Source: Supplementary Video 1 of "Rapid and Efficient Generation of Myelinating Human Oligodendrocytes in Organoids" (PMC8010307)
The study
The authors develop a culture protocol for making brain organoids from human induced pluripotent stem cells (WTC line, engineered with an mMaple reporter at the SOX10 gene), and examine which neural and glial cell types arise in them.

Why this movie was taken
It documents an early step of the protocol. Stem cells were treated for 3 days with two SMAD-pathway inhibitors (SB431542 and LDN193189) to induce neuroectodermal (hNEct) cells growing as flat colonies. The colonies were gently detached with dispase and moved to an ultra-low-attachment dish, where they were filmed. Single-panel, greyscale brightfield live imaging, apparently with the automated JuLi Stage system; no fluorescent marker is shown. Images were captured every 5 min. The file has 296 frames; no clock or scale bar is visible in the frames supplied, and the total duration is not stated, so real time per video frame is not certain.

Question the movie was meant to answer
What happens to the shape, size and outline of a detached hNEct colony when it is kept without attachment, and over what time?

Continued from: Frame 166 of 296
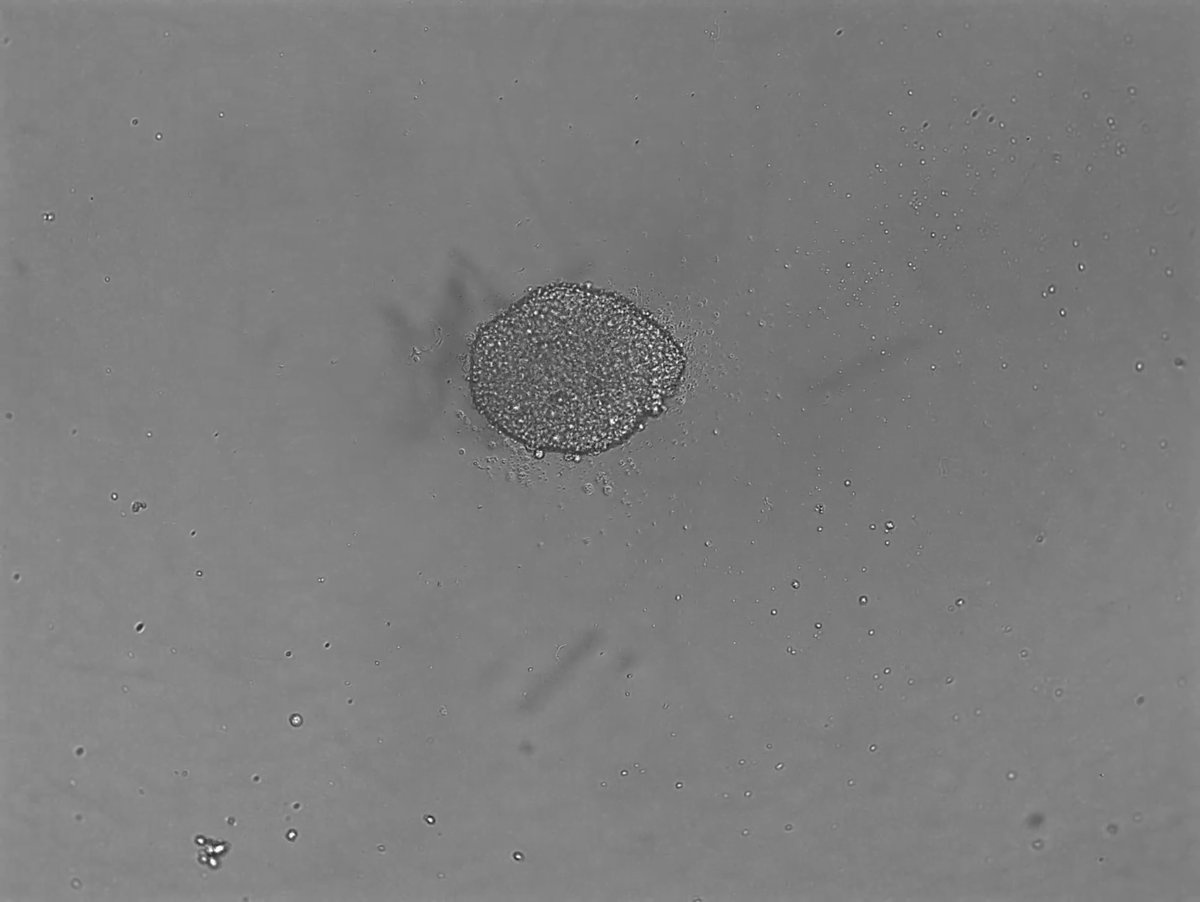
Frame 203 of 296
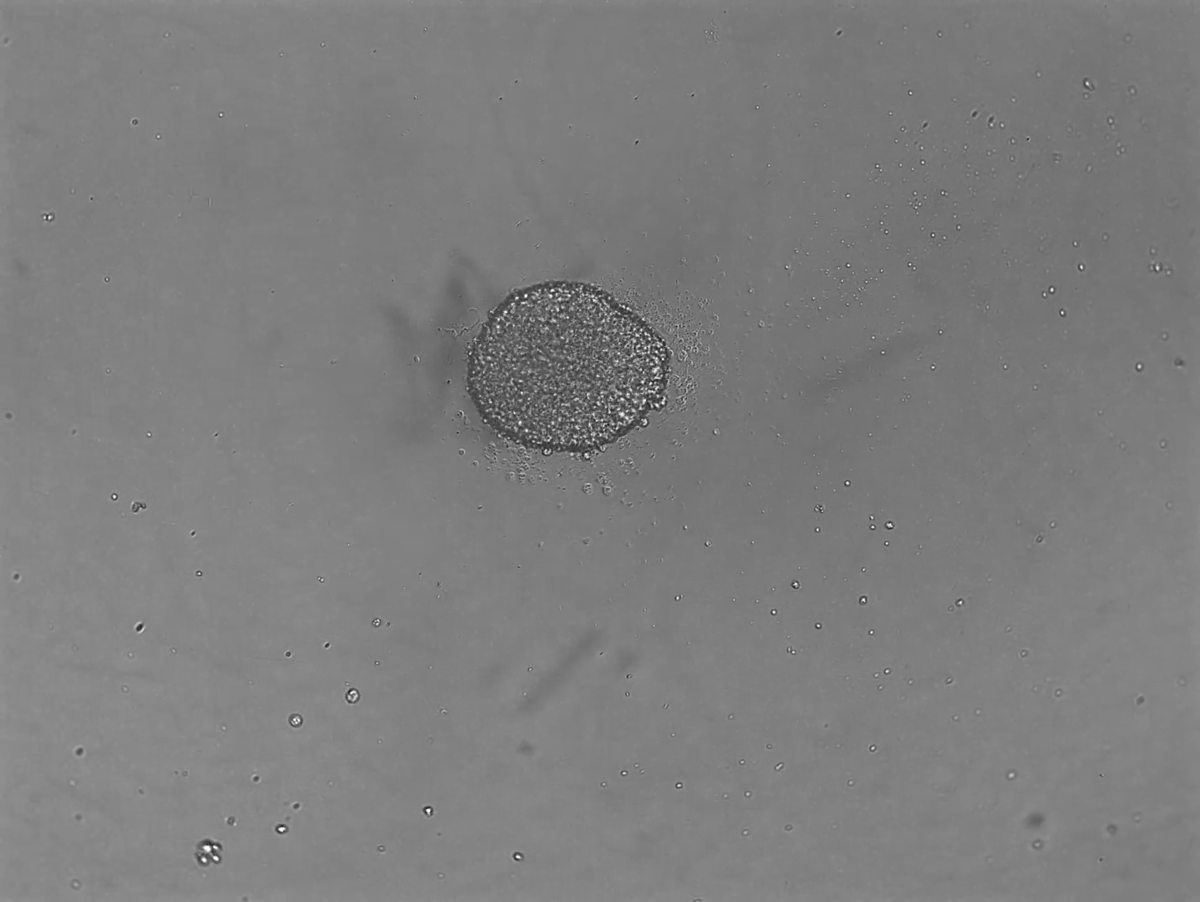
The colony is rounding by drawing in its most protruding end. Its long axis shortens by about 5%, somewhat more in the second half of the interval, while its short axis barely changes, so the oval moves closer to a circle. The slightly pointed end near the old lobe blunts most, and a patch of small particles is uncovered as it withdraws. This is what roughly even tension around the margin would produce, because inward pull is greatest where the edge curves most sharply. The shallow notch and a knob of rounded cells persist beside that end, so healing there remains incomplete.

The dark rim is now broader and more even, supporting a thickening edge. Projected area falls by about 4-5%; if tissue volume is conserved, the missing width must go into height, probably as cells lengthen or stack. The uncovered particles stay where they are, consistent with shed cells, fragments or residue left by the tissue, but their identity is unclear. The interior still transmits light, so the colony remains well short of a sphere after another three hours, at one capture per frame.

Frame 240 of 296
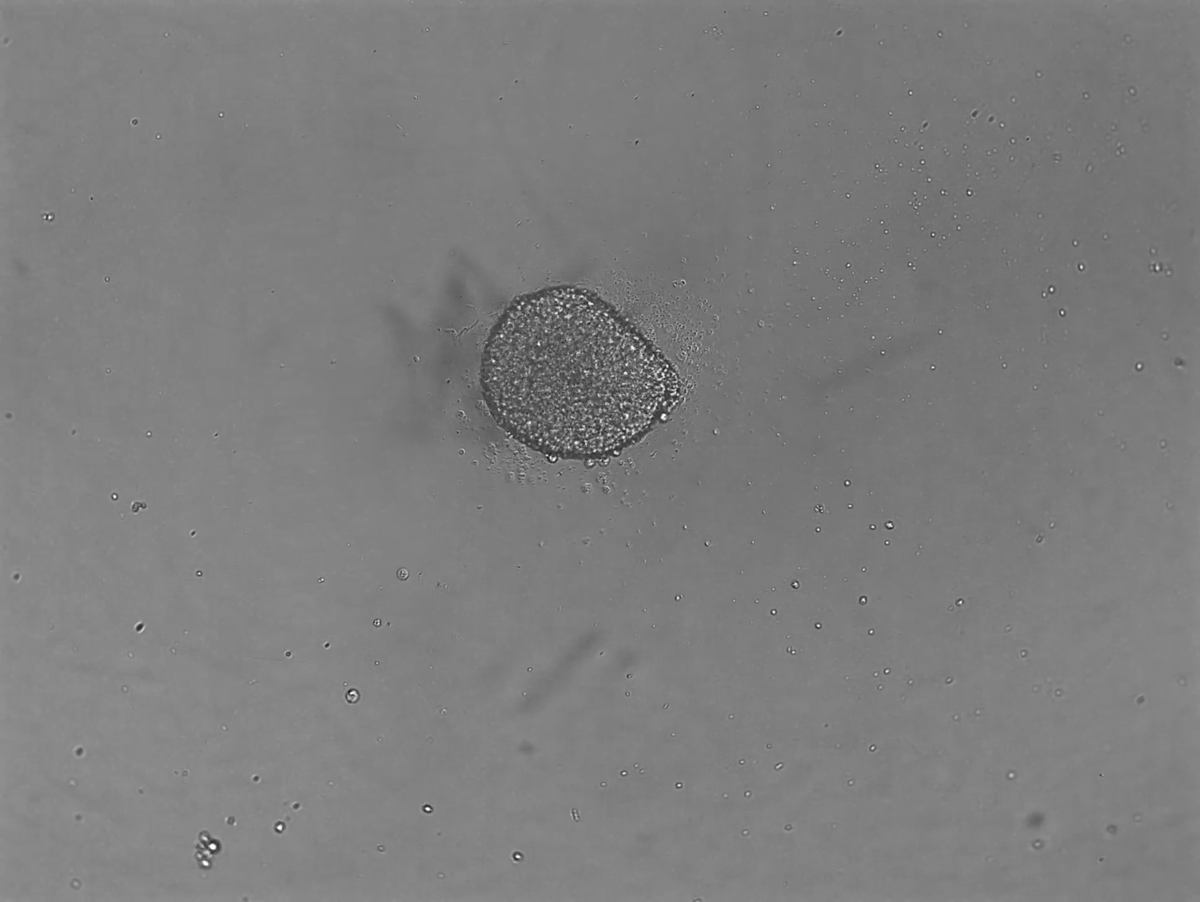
The colony is losing its near-circular outline and becoming a teardrop, so contraction is now uneven rather than simply rounding it. The end beside the old lobe narrows in the first half of the interval, and both adjoining flanks straighten. Overall length and width hardly change. Earlier I credited even tension around the margin with blunting this end; its renewed point shows that balance did not hold.

The broad end withdraws from stationary particles while the pointed end advances over its own surroundings, so the body shifts toward the tip. The tip may be weakly stuck to debris or the dish, or its rounded, loosely packed cells may resist compaction while the flanks tighten; a tilt or slow drift could contribute.

The notch beside the tip largely fills, leaving one prominent rounded cell, so edge repair continues. Elsewhere the dark rim stays thick, but it is faint at the tip, which is probably thinner. At one capture per frame, this took about three hours.

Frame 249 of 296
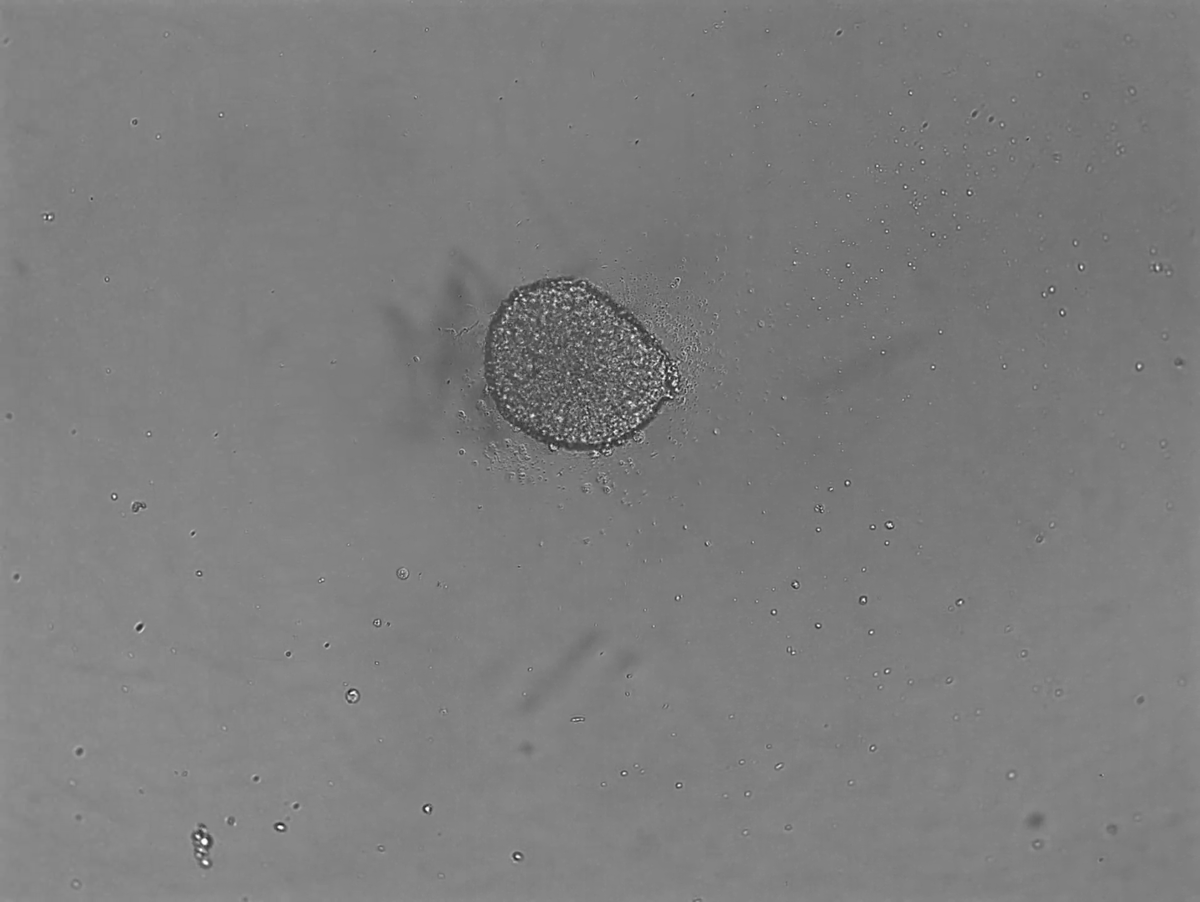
The colony keeps its length and narrows slightly while the whole tissue moves sideways. The body shifts across its long axis and turns by only a few degrees, fastest late in the interval, while fixed particles stay put. Its length is unchanged and its width falls by about 2-3%. So small a narrowing, arriving with the movement, could be tilt as well as contraction, so it is weak evidence for tightening of the flanks.

The tip travels with the body past stationary particles, which weakens my idea that it was stuck there. It now looks like a small knob of rounded cells, with a sharp notch at its base. The single prominent rounded cell beside the knob stays bright through most of the interval, then dims and leaves the outline within about ten minutes as the body moves. It may have been drawn in, turned out of view or detached; no matching free cell is obvious.

The knob cells probably remain less tightly joined than the epithelium behind them and may be squeezed outward as the neighbouring margin tightens. Cells beading the adjoining flank move with the rim and protrude less, suggesting further integration or a changed viewing angle. This took about 45 minutes at one capture per frame.

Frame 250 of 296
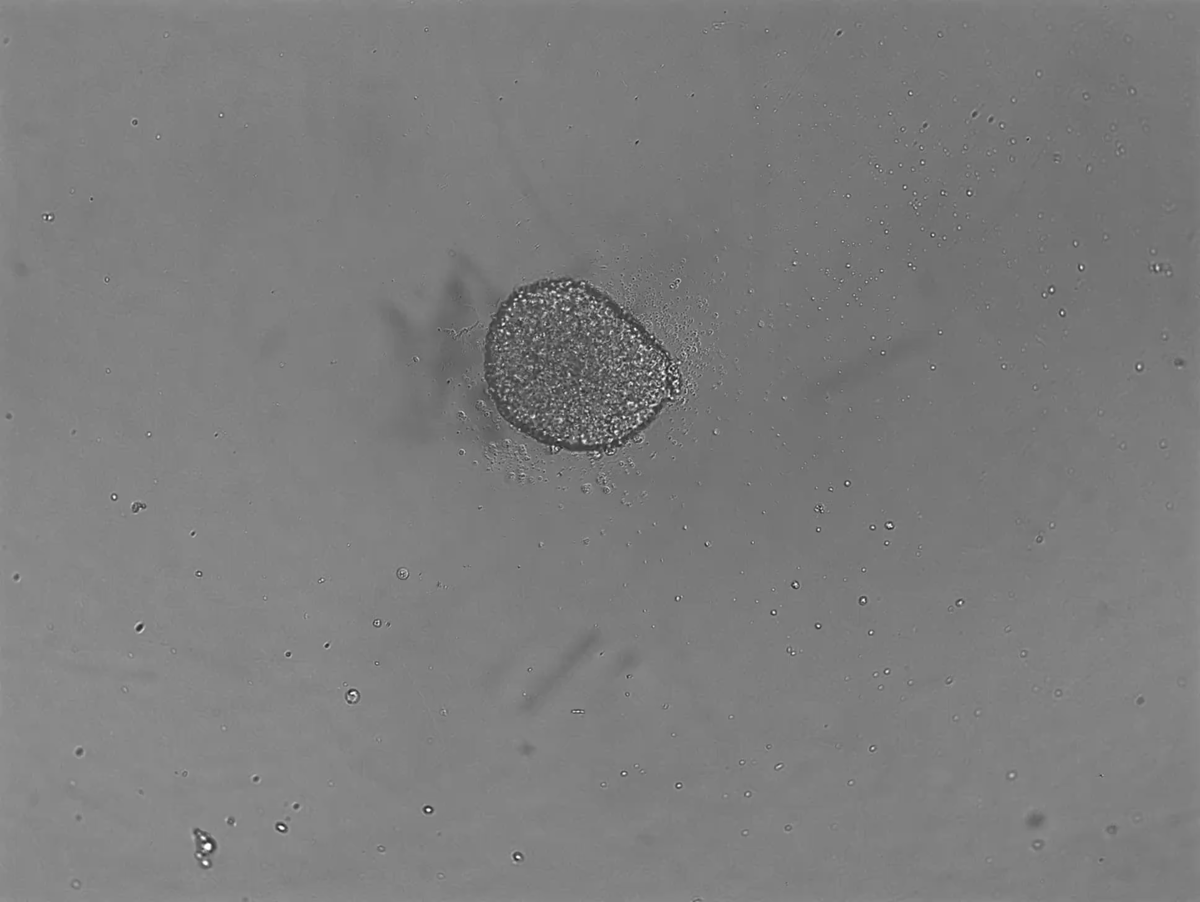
The colony holds its size and teardrop outline over this single step, about 5 minutes at one capture per frame. The body no longer moves measurably against the surrounding particles, so the recent shift and turn was a brief displacement, not steady travel. Contraction this slow would not show in so short a time, so the stillness does not mean that tension has relaxed.

The rounded cells at the tip remain attached as a small cluster, neither absorbed nor released, though the notch at its base looks less sharp. They may have shifted slightly against the epithelium, but the interior texture also changes throughout, so a small change in focus or tilt could explain both. Rounded cells are again distinct along the flank near the tip, so their reduced protrusion in my last note was probably partly a viewing effect and weak evidence for integration.

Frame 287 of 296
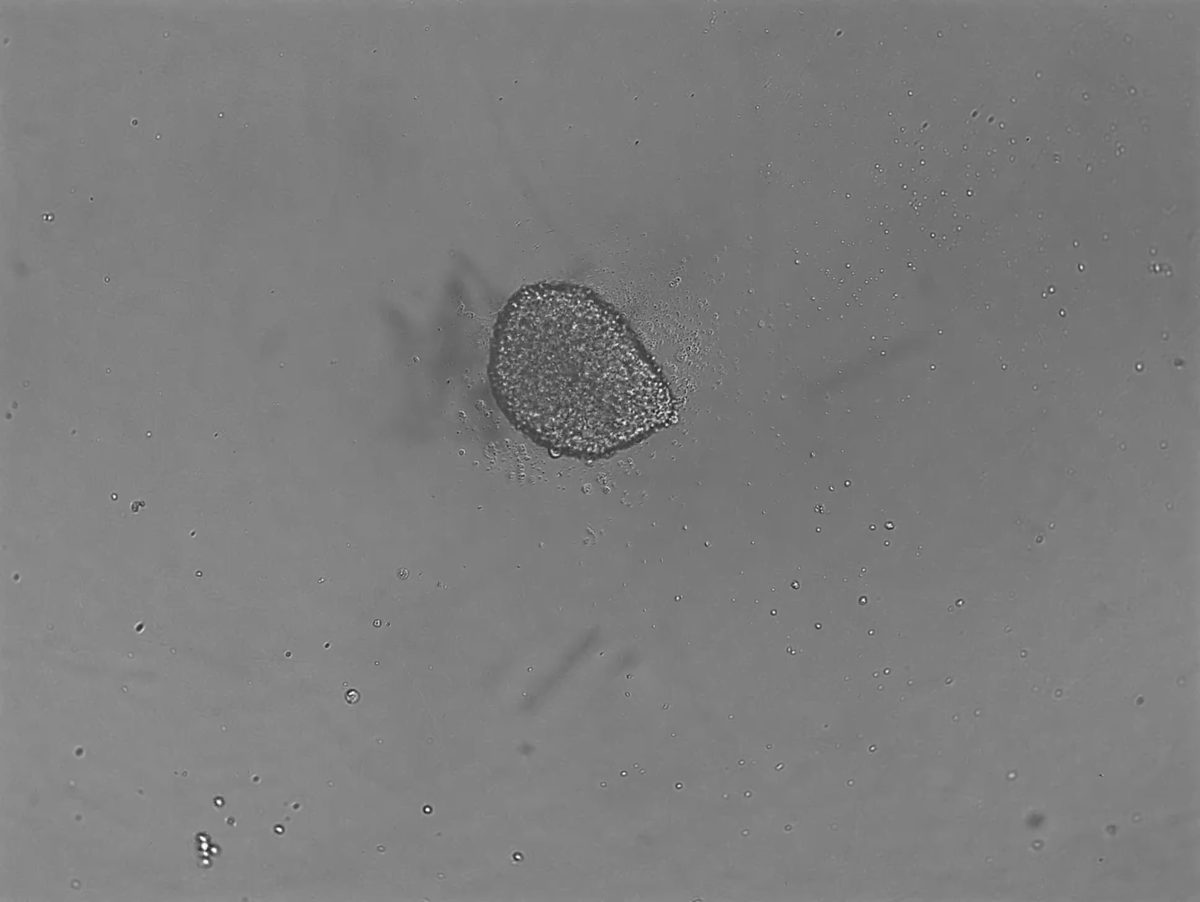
The colony is taking up most of the rounded cells at its tip, yet it becomes less round. Early in the interval the knob shrinks from a cluster to one or a few protruding cells, and its basal notch opens into the flanks. No comparable cluster is left outside, so most cells were probably pulled into the epithelium through new cadherin contacts. Small particles lie where the knob had been, so some shedding remains possible.

The teardrop narrows by about 5% while its length hardly changes. Its long axis swings by about 15 degrees, but the tissue texture turns by only about half of that. Part of the swing is therefore a turn of the whole body, which is not firmly anchored, and the rest is reshaping. Tension is probably still uneven, stronger along the tightening flanks than at the tip, although tilt could contribute. Rounded cells become prominent along one flank and then subside, so edge repair is not steady.

The interior still transmits light after about three hours at one capture per frame: this is a compacted, thick-rimmed body, not clearly a sphere.

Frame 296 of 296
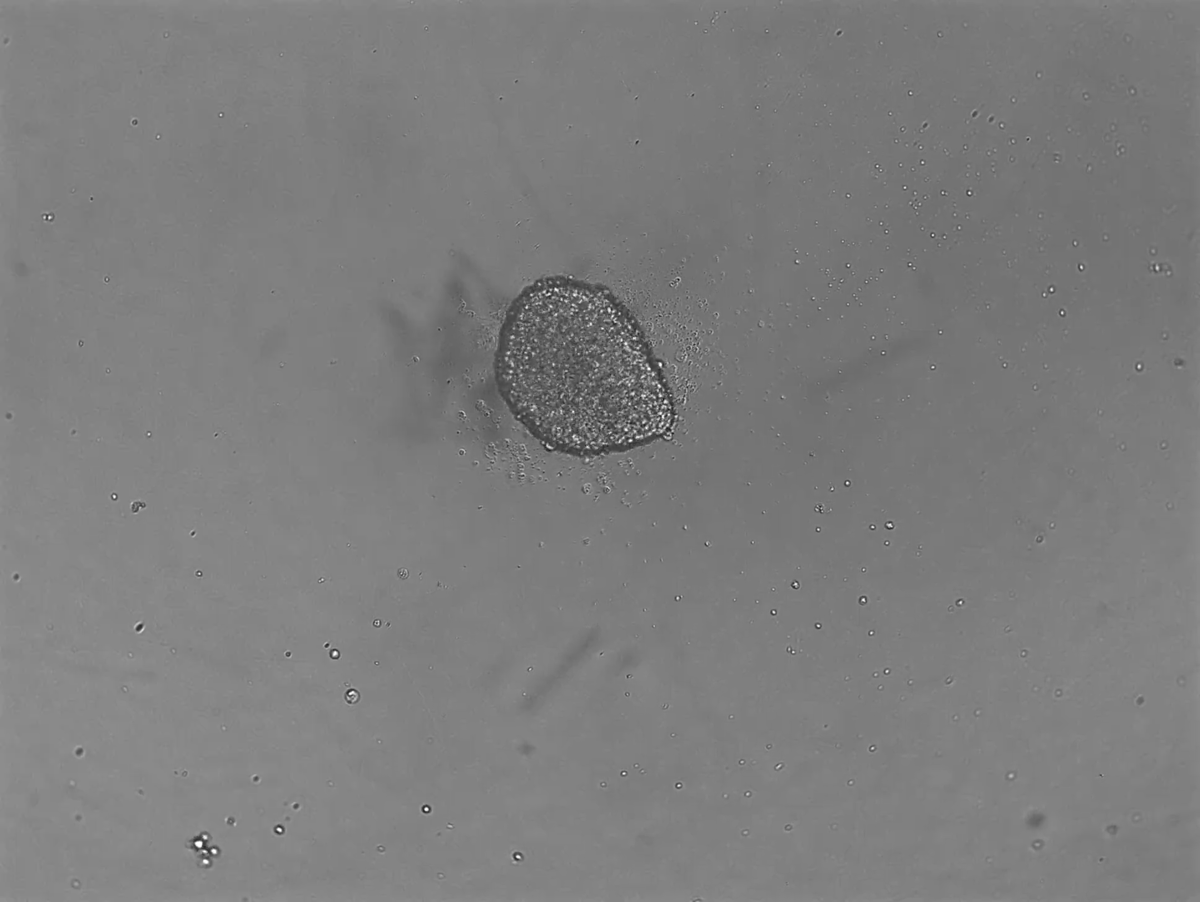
The colony reshapes its narrow end without shrinking or becoming rounder overall. The straight flank leading to the tip bows outward, gradually over the interval, so the narrow end looks fuller, but the tip remains a distinct corner. The body's length, width and area hardly change. It also turns by about 8 degrees; turning in the plane cannot bow a flank, although tilt could.

My idea of lasting stronger tension along both flanks now looks weaker, since one of them has slackened. Probably the tip cells have joined the tissue well enough for cells to shift into the narrow end, redistributing tissue within a nearly constant outline. With no further loss of area over about 45 minutes, contraction has either paused or become too slow to see.

The dark rim now runs more continuously around that end, suggesting a thicker edge. One rounded cell still protrudes at the tip and others appear along the adjoining flank, either squeezed out or turned into view.

After about 24.5 hours, at one capture per frame, the ragged sheet has become a compact, mostly smooth-edged body. Its interior still transmits light, so this movie does not establish a sphere.

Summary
These neuroectodermal cells behave as a cohesive epithelium whose shape depends on the balance of forces. Dispase removes the matrix hold that kept the sheet spread, while cell-cell junctions keep it whole; actomyosin tension and spreading adhesion, known from other epithelia and not imaged here, probably then reshape it. At one capture per frame, projected area fell about 13% in the first hour, mostly by narrowing (frames 1-12), then recovered by about 11% until about 6 hours (frame 72). Meanwhile the small side lobe was absorbed, clefts filled and protruding cells were drawn in (frames 12-93). Lasting compaction then began and was fastest between about 7.5 and 9 hours (frames 90-107). It continued at roughly 1.5% per hour while the rim darkened, suggesting a thicker edge, and nearly stopped after about 22 hours. The outline was roundest at about 17-20 hours, then became a longer teardrop. Final area was about 30% below the start. Since few cells were visibly lost, the tissue probably gained height.

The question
A detached colony stays in one piece, smooths its ragged outline and contracts moderately into a compact, thick-rimmed body over about a day. Size changes in three steps: quick recoil, partial re-spreading, then slow compaction. The outline is a nearly smooth oval by frames 129-166 except for one recurring notch, and it ends as a teardrop (frame 296) less round than at frame 203, so rounding is neither complete nor steady. The movie answers clearly for outline and projected size. Brightfield shows no height, the interior still transmits light, there is no scale bar, and times assume every capture was kept. It does not show a finished sphere, and it follows only one colony. A slow course is plausible: dispase-detached tumour cell sheets kept under shaking closed within 24 hours and usually needed about 72 hours to become spherical [PMC5931581].

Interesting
First, the colony recoils, relaxes and only then compacts. Release of stored tension may come first, and dispase-treated cells may need hours to rebuild adhesion before they can sustain contraction. Keratinocyte sheets lifted with dispase shrink far more, to 20-25% of their area at once, and much less with blebbistatin [PMC3599259], so this epithelium may carry less tension. I am fairly confident of the order, not the cause, since settling or tilt could affect the early steps. Blebbistatin or E- and N-cadherin blocking antibodies, added before release or at 6 hours, with side-view imaging, would separate these.

Second, the teardrop's tip forms near a notch on the flank between the absorbed lobe and the neighbouring corner, where closure reverses at about 12-14 hours and rounded cells bulge out. The lobe's own junction becomes smooth. That stretch of margin may be less well joined, or may expel damaged cells. My confidence is low. Live junction, myosin and caspase reporters and many lobed colonies would test it.

Third, a halo of particles builds up beside the rim from about 5 hours, while open dish farther away gains none, and it stays in place as the rim retreats. It therefore probably comes from the colony, as dying cells, fragments or residual matrix. Annexin V, a caspase-3 reporter and laminin or fibronectin staining would identify it.

